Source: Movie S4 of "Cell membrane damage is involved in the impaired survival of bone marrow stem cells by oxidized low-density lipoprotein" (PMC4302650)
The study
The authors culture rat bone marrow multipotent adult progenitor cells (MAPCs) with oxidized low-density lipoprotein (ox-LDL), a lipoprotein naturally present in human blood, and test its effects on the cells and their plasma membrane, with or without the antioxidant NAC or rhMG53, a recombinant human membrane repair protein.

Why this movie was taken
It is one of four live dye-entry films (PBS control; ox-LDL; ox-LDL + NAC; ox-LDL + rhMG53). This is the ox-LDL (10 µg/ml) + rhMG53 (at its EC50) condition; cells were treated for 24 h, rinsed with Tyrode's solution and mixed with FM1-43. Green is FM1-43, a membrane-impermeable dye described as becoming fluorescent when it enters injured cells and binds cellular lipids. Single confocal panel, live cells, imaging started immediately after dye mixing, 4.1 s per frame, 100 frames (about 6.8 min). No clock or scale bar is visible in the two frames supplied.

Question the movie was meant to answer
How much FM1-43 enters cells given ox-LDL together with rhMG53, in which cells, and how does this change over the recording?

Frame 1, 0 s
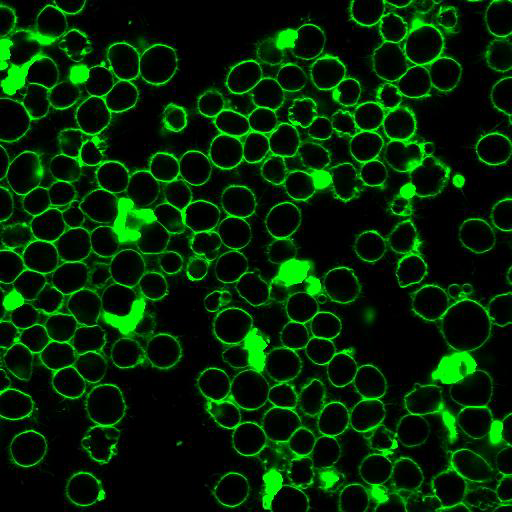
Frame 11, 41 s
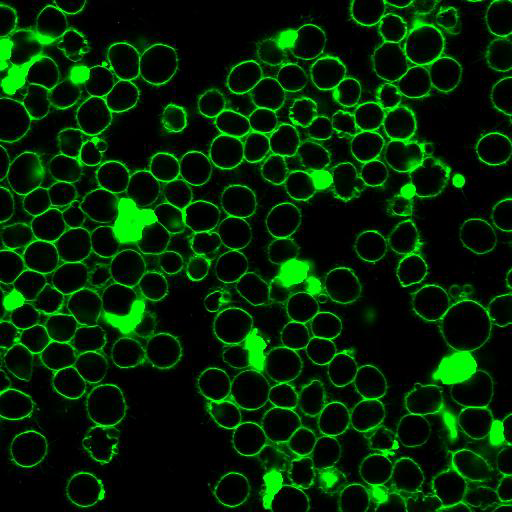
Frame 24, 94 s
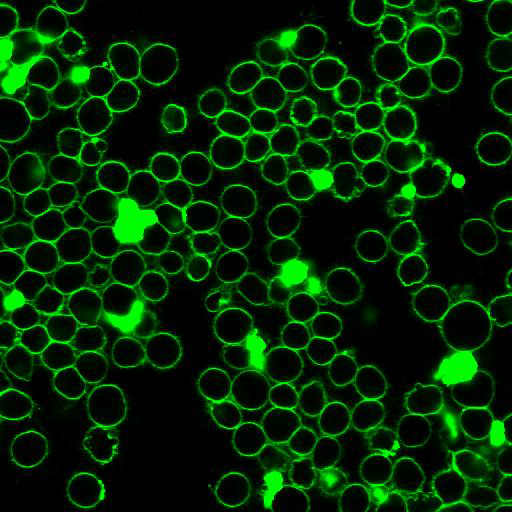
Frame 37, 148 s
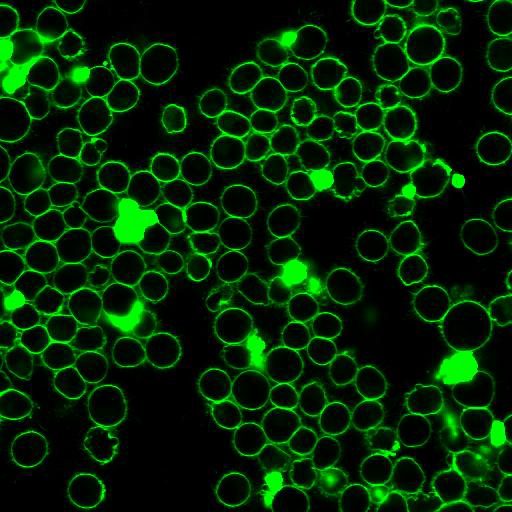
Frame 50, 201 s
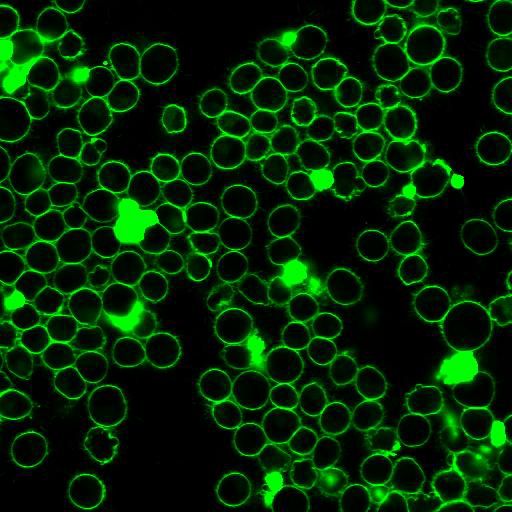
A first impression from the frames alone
Surface smoothing comes before one-sided internal label in at least two cells. Seen: both cells begin with irregular or fuzzy outlines, become rounder and smoother by about 200 s, and only then (from about 240-310 s) show a clear internal patch or crescent on one side. The notes record smoothing and slow loading, mostly as separate things. Inference: the order suggests that excess surface membrane (ruffles, microvilli or small blebs) is taken back and carries dye inward, so part of the slow signal would be membrane retrieval rather than leak. Compensatory endocytosis after injury is known in other cells and would link the two. Coincidence is possible because smooth cells also load.

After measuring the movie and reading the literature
Cell smoothing does not predict dye uptake
Two rat marrow stem cells do become rounder and do gain dye on one side, but in one of them the two changes overlap, and across 89 to 108 traced cells of the same film smoothing does not tell which cells take up more dye.

What cannot be tested comes first: the film has one membrane dye, one plane and no inhibitor, so whether dye entered by leak or by membrane retrieval is open.

Both named cells become rounder and both gain dye on one side. The claimed order holds clearly in one of the two. Cell A rounds to half its final extent at 82 s, and its patch starts at about 111 s. Cell B has a patch starting at about 25 s, with an interval of 0-78 s that overlaps its smoothing. By 200 s, B already has two thirds of its final patch, so 240-310 s is when the label is easy to see and not when it starts. The A patch lies near the lost bulge, the B patch opposite the lost corner.

The reader proposed that withdrawn surface carries the dye in. If so, smoother cells should load more, or at a time set by smoothing. On amount the answer is no in this field: rho is -0.16 in 108 traced cells and -0.12 in 89 after I inspected the outlines and dropped doubtful ones. A planted effect of 0.3 SD would have been found in 94% of trials; 0.2 SD only in 64%. Uneven label appears in 7 of 18 smoothers and 21 of 71 other cells. Fifteen cells round at the start and without smoothing show it strongly.

On timing one result went the other way. Using the whole interior, smoothers began later than others, 172 against 112 s (p=0.006). In regions kept away from the rim this vanished (116 against 92 s, p=0.89), and smoothing came before the patch in 11 of 18 smoothers, against 55% with shuffled times. Rim fuzz that fades as a cell smooths may have delayed the first fit; that is an inference. Within those 18 cells, smoothing time and patch onset still lean together (rho 0.43, p=0.07), so a weak timing link is not ruled out.

No other film shows smoothing predicting total dye gain (0 of 3). In the NAC film late loaders looked smoother early, with the opposite sign later, more as if loading disturbs the shape or the traced outline.

The most likely account is coincidence of two common trends: slow labelling of internal membranes and relaxation of some irregular cells, with focal change a possible contributor. The paper plots only mean dye (Fig. 4C) and describes no shape change in what I read. Compensatory endocytosis after wounding is known from PMC11672324 and PMC3776555; this film does not demonstrate it.

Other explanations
1. Surface retrieval carries dye inward (~7% as a population process). For: order and place in A. Also for: with the interior 90th-percentile measure in the cleaned set, smoothers load later (172 s, n=16, versus 112 s, n=63; p=0.006; p=0.0175 and rho 0.36 under a slightly different cut); at n=108 it was 160 versus 112 s, p=0.065. Mean-interior onset 136 versus 88 s, p=0.069. Against: this disappears in regions kept away from the rim (116 versus 92 s, p=0.89), so fuzz from the shrinking rim may have delayed the fit (inference). Half-smooth time versus patch onset is rho 0.43, p=0.07, n=18: not settled. No link with amount.
2. Focal change or settling (~25% as a contributor to rounding; compatible with coincidence). For: loss of sharpness; in PBS, cells and substrate fibres leave the plane. Against as sole cause: graded one-sided patches with dark opposite sides.
3. Loading alters shape, or disturbs the traced outline (~5% in S4; plausible for S3). For: S3 patch onset correlates +0.59 with earlier and -0.53 with later smoothing, as expected if loading cells lose roundness or their outlines snap to bright interiors. Against in S4: later-smoothing control -0.03. For A, area rises only from 703 to ~720 by ~65 s then falls; B falls from 682 to ~590 and ends at 632: no clear swelling.
4. Compression or rim bleed-through for the two patches (~2%): against, steady local rise inside the rim.

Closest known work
Nearest for the proposed mechanism: PMC11672324 (opened, passages): compensatory clathrin endocytosis near the wound after resealing, linked to lowered membrane tension. Same: surplus membrane removed after injury. Differs: different cells, wound site known, no FM1-43 smoothing order in the passages read. PMC3776555 (opened, passages): wounding or SLO triggers caveolar endocytosis and merging vesicles; molecular markers, no smoothing order. Nearest for the picture: PMC12338662 (opened, passages): FM1-43 uptake in histone-treated endothelial cells begins at subcellular hot spots and spreads. PMC8371123 (opened, passages): dynamin/TMEM16F membrane reserves. PMC6933383 (opened, passages): same group, cells and assay, mean dye curves only. PMC4302650 (source, opened). PMC3839538 (not opened): massive endocytosis after Ca transients. Left as new: nothing established; only an unexplained order in one cell.

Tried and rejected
Initial irregularity, outline roughness, area and area change as predictors of loading in S4: none positive; several weakly negative (e.g. roughness loss -0.21, p=0.03). Lagged rate correlation: no positive-lag peak in S4. An earlier onset comparison (112 versus 88 s, p=0.40) used unequal loading cuts, so it is replaced by checks. S2/S3 smoothing versus late gain (0.41, 0.47) fell to 0.09 and 0.23 after controlling for area change and early load. The first set of 108 S4 outlines included doubtful ones; I removed 19 by eye. Outlines in S1-S3 were filtered by rule only, not checked one by one. Many tests were run and p values are uncorrected.

